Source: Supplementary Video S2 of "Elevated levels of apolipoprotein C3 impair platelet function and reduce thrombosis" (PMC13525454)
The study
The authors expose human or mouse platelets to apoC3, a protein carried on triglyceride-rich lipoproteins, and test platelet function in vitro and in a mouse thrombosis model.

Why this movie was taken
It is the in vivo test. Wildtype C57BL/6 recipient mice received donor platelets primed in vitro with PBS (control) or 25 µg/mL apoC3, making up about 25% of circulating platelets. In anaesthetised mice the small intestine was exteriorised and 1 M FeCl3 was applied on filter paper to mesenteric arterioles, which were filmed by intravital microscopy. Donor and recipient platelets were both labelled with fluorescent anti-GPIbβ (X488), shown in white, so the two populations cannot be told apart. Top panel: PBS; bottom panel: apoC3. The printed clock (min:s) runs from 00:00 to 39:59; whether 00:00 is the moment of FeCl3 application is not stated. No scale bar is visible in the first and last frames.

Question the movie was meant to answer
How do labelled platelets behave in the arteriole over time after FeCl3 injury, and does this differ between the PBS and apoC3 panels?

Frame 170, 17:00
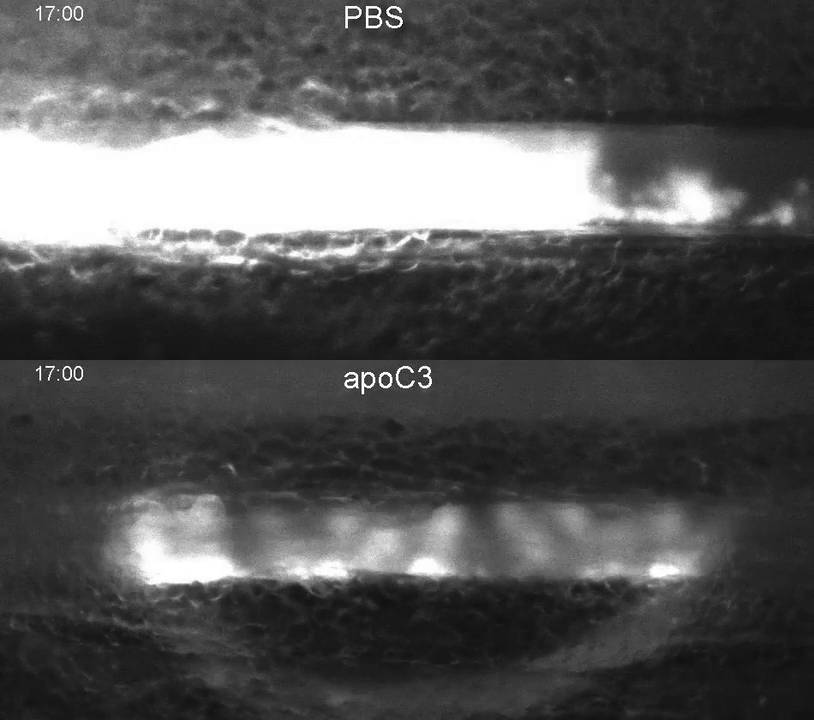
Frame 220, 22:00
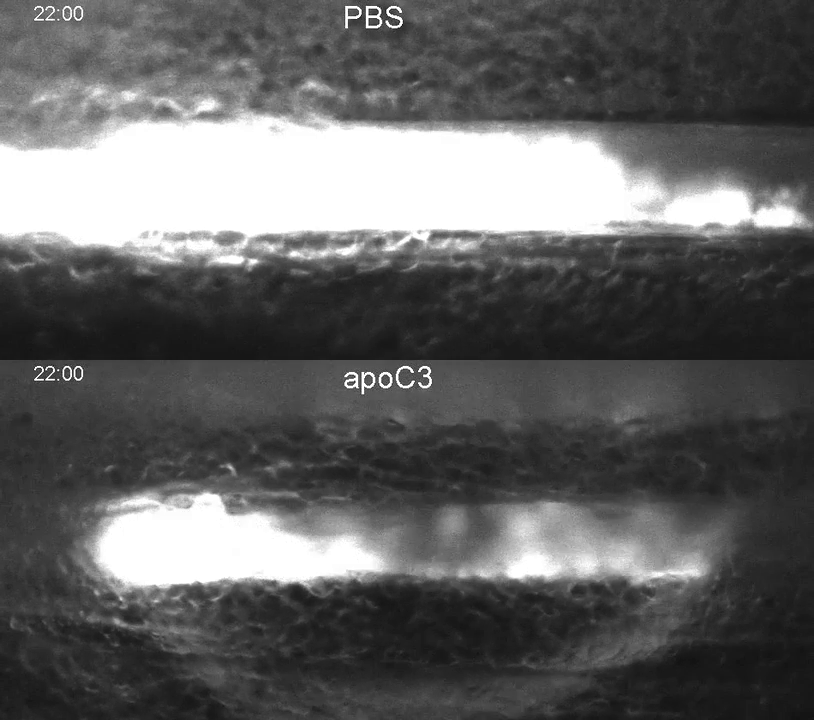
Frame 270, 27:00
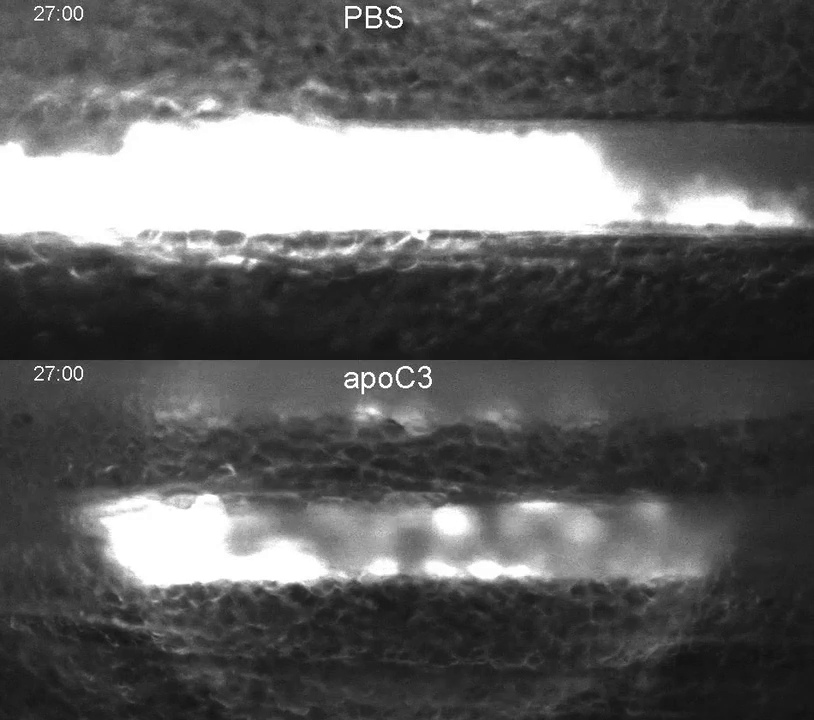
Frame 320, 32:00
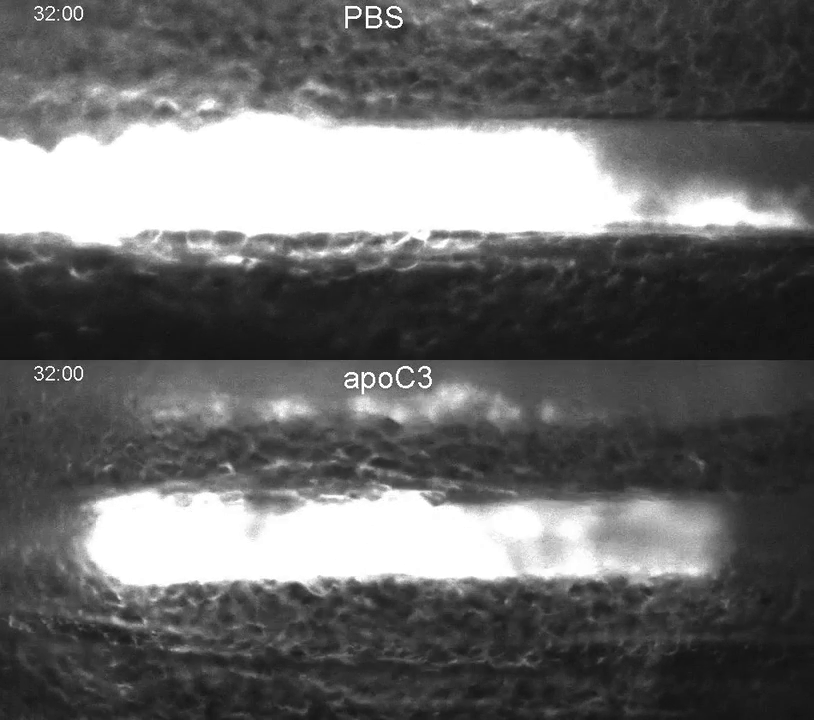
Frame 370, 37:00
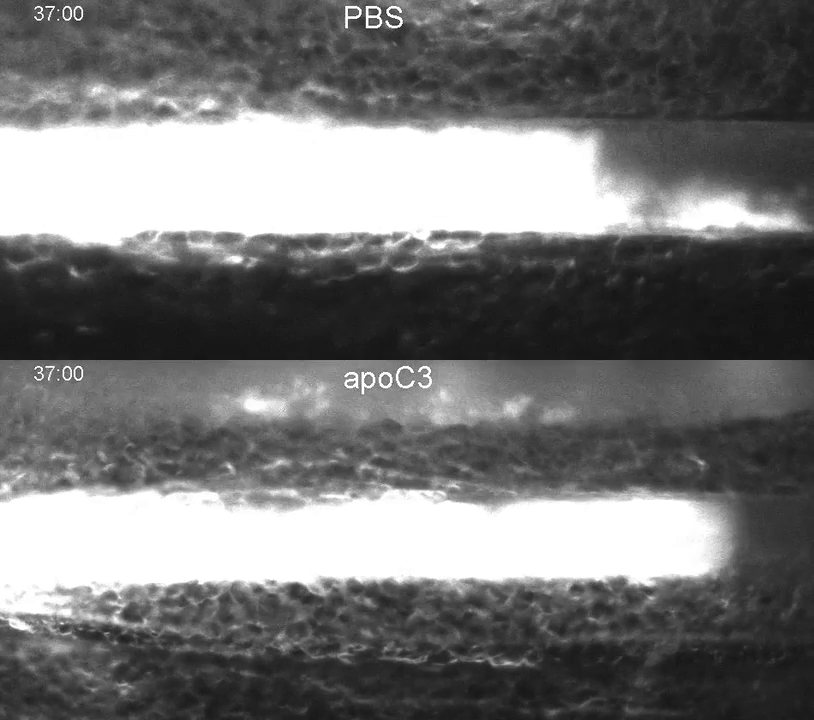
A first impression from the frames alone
The apoC3 thrombus behaves like a relaxation oscillator with a rising failure threshold, not a steadily weak thrombus. Seen: the mass fills and empties repeatedly, with losses near 16:30, 21:00, 26:30, 29:00, 31:00, 33:30 and 37:30. Pre-collapse masses tend to get larger: under half the stretch at first, over half by 26:00 and 30:00, and the whole stretch at 37:00. The last loss leaves most of the mass behind. Inference: failure may be triggered when filling raises the pressure drop and shear above what the current bonds can bear, while a remnant strengthened by each cycle raises that limit. This predicts that apoC3 priming changes how fast mechanical strength develops rather than how fast platelets are captured, because regrowth takes only one to two minutes. The PBS mass shows only edge turnover at the same times.

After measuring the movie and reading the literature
Unstable clot fills and clears about every two minutes
In the one filmed mouse vessel with apoC3-treated platelets, the clot refilled and partly cleared about eleven times, roughly every two minutes, before it held, while the one control vessel filled once and then only frayed at its edges.

This is one vessel per arm, and no other movie shows the experiment, so neither the cycling nor its cause could be replicated. Flow, pressure and fibrin were not recorded.

Does a thrombus containing apoC3-primed platelets simply grow slowly, or does it keep breaking? Here it keeps losing ground. The movie holds 81 unique images, 30 s apart. The bright fraction of the apoC3 lumen falls eleven times between 13:30 and 37:30 (seven to eleven by threshold) and then settles near 0.88 (images). These are not focus or lamp effects: tissue moves less than a pixel, and when lumen area falls by 0.35 at 29:00 the neighbouring vessel keeps 98% of its brightness.

The PBS vessel fills in 6.5 min without a fall, then frays at its edges. Falls above 0.05 per image number 0 in PBS and 12 in apoC3, 11 of them at fill levels PBS crossed. Saturation of 69% of PBS lumen pixels could hide internal turnover. apoC3 refilling is about as fast as PBS filling, which fits the idea that holding, not capture, is the weak step.

The reader's stronger claim divides. The regularity is supported as sampled: a 2.1 min period appears at every threshold tested, 9 of 10 intervals are 2.0-2.5 min at the threshold used, and the period drifts only from 2.05 to 2.17 min. Three results temper it: the mean interval equals that of noise sampled every 30 s, the first half alone is weak, and a faster cycle could alias to this value. The rising failure threshold is not shown. Troughs rise with the peaks, a trend with short-memory noise gives the same correlations, and losses follow high fill no more than regression to the mean predicts. Loss size does not set refill time; larger losses refill faster. External pacing stays open, though the neighbouring vessel shows no such rhythm.

The best account is repeated partial embolisation and recapture on a mass that gradually consolidates; consolidation by fibrin or contraction is inference. The paper already says aggregates in this movie 'appeared less stable', reports delayed stable occlusion and proposes 'chain breakers', but gives no loss count or rhythm in the text read. The image of Fig 8C was not available.

Cyclic thrombus growth and embolisation is classical in the Folts model, emerges from bond-rupture simulations, and increased embolisation accompanies P2Y12 blockade or poor fibrin formation. What is left as new is the near-fixed cycle up to stable fill. The deciding test is loss timing in the remaining arterioles at 1 s or faster, unsaturated, with flow, pressure and fibrin.

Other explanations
1. External pacing (slow pressure, vasomotor or gut-motility rhythm) repeatedly breaks a weak mass. About 20%. For: period nearly constant, 2.05 to 2.17 min, while peak fill grows about fivefold and the remnant sevenfold. Against: no such rhythm in the adjacent vessel or the lumen to the right (p 0.84-0.97), no tissue shift; diameter hardly tracks fill (r=0.21), though that edge finder fails late in the movie.
2. Aliasing of a faster cycle by 30 s sampling: cannot be excluded for the period value (about 15%, overlaps the others); it does not remove the losses.
3. Emboli from upstream passing through. About 10%. For: changes at the left end weakly precede those at the right by one image (r=0.36). Against: a persistent left mass and rising troughs; phases along the vessel show no clean propagation.
4. Focus, lamp or exposure change. Under 5%.
5. Vessel-to-vessel injury difference rather than apoC3: not excluded for the cycling. The paper supports delayed stable occlusion (n=9 arterioles), not cycling.

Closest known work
Nearest: PMC3096575 (opened), Folts model: platelet thrombi form periodically and embolise, giving cyclic flow reductions whose size and frequency track platelet activity. Same: cyclic build-up and loss. Differs: stenosed dog coronary, flow trace, no apoC3, no passage to stable fill.
PMC10275038 (opened): simulated repeated embolisation prevents occlusion; bond rupture decides stability. Same: the reader's mechanism in essence. Differs: computed.
PMC2853564 (opened): P2Y12 blockade, 4-5 fold more emboli in mice. Same: weaker platelet signalling, unstable thrombus. Differs: target, model.
PMC6899896 (opened): Bambi-/- mice, more emboli with low fibrin. Differs: endothelial cause, 3 min laser injury.
PMC3880267 (opened): microfluidic detachment after occlusion, more under aspirin. In vitro.
PMC10886774 (opened): lamellipodia dispensable for stable thrombi, a caution against lamellipodial loss as cause.
PMC7596481 (opened): growth and shrinkage balance. PMC7837688 (opened): no unstable-thrombus data in passages read.
Left as new: a near-fixed two-minute cycle up to stable fill with apoC3-primed platelets, in one vessel.

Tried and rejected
Focus or lamp change: rejected. Rising failure threshold from peak heights: not separable from trend plus short-memory noise. Fill-triggered failure: no more than regression to the mean. Loss size setting refill time: no relation. Mean peak interval as evidence of rhythm: rejected, noise gives the same mean. Rhythm in adjacent vessel or uninvolved lumen: not found. Rhythm in PBS: a slower wobble of 2.8-3.7 min, not significant (p 0.05-0.67); injection shows a rhythm of 0.02 would be seen in PBS bright area, but not inside saturated pixels. Travelling wave along the vessel: no clean propagation. Diameter: edge finder unreliable late.

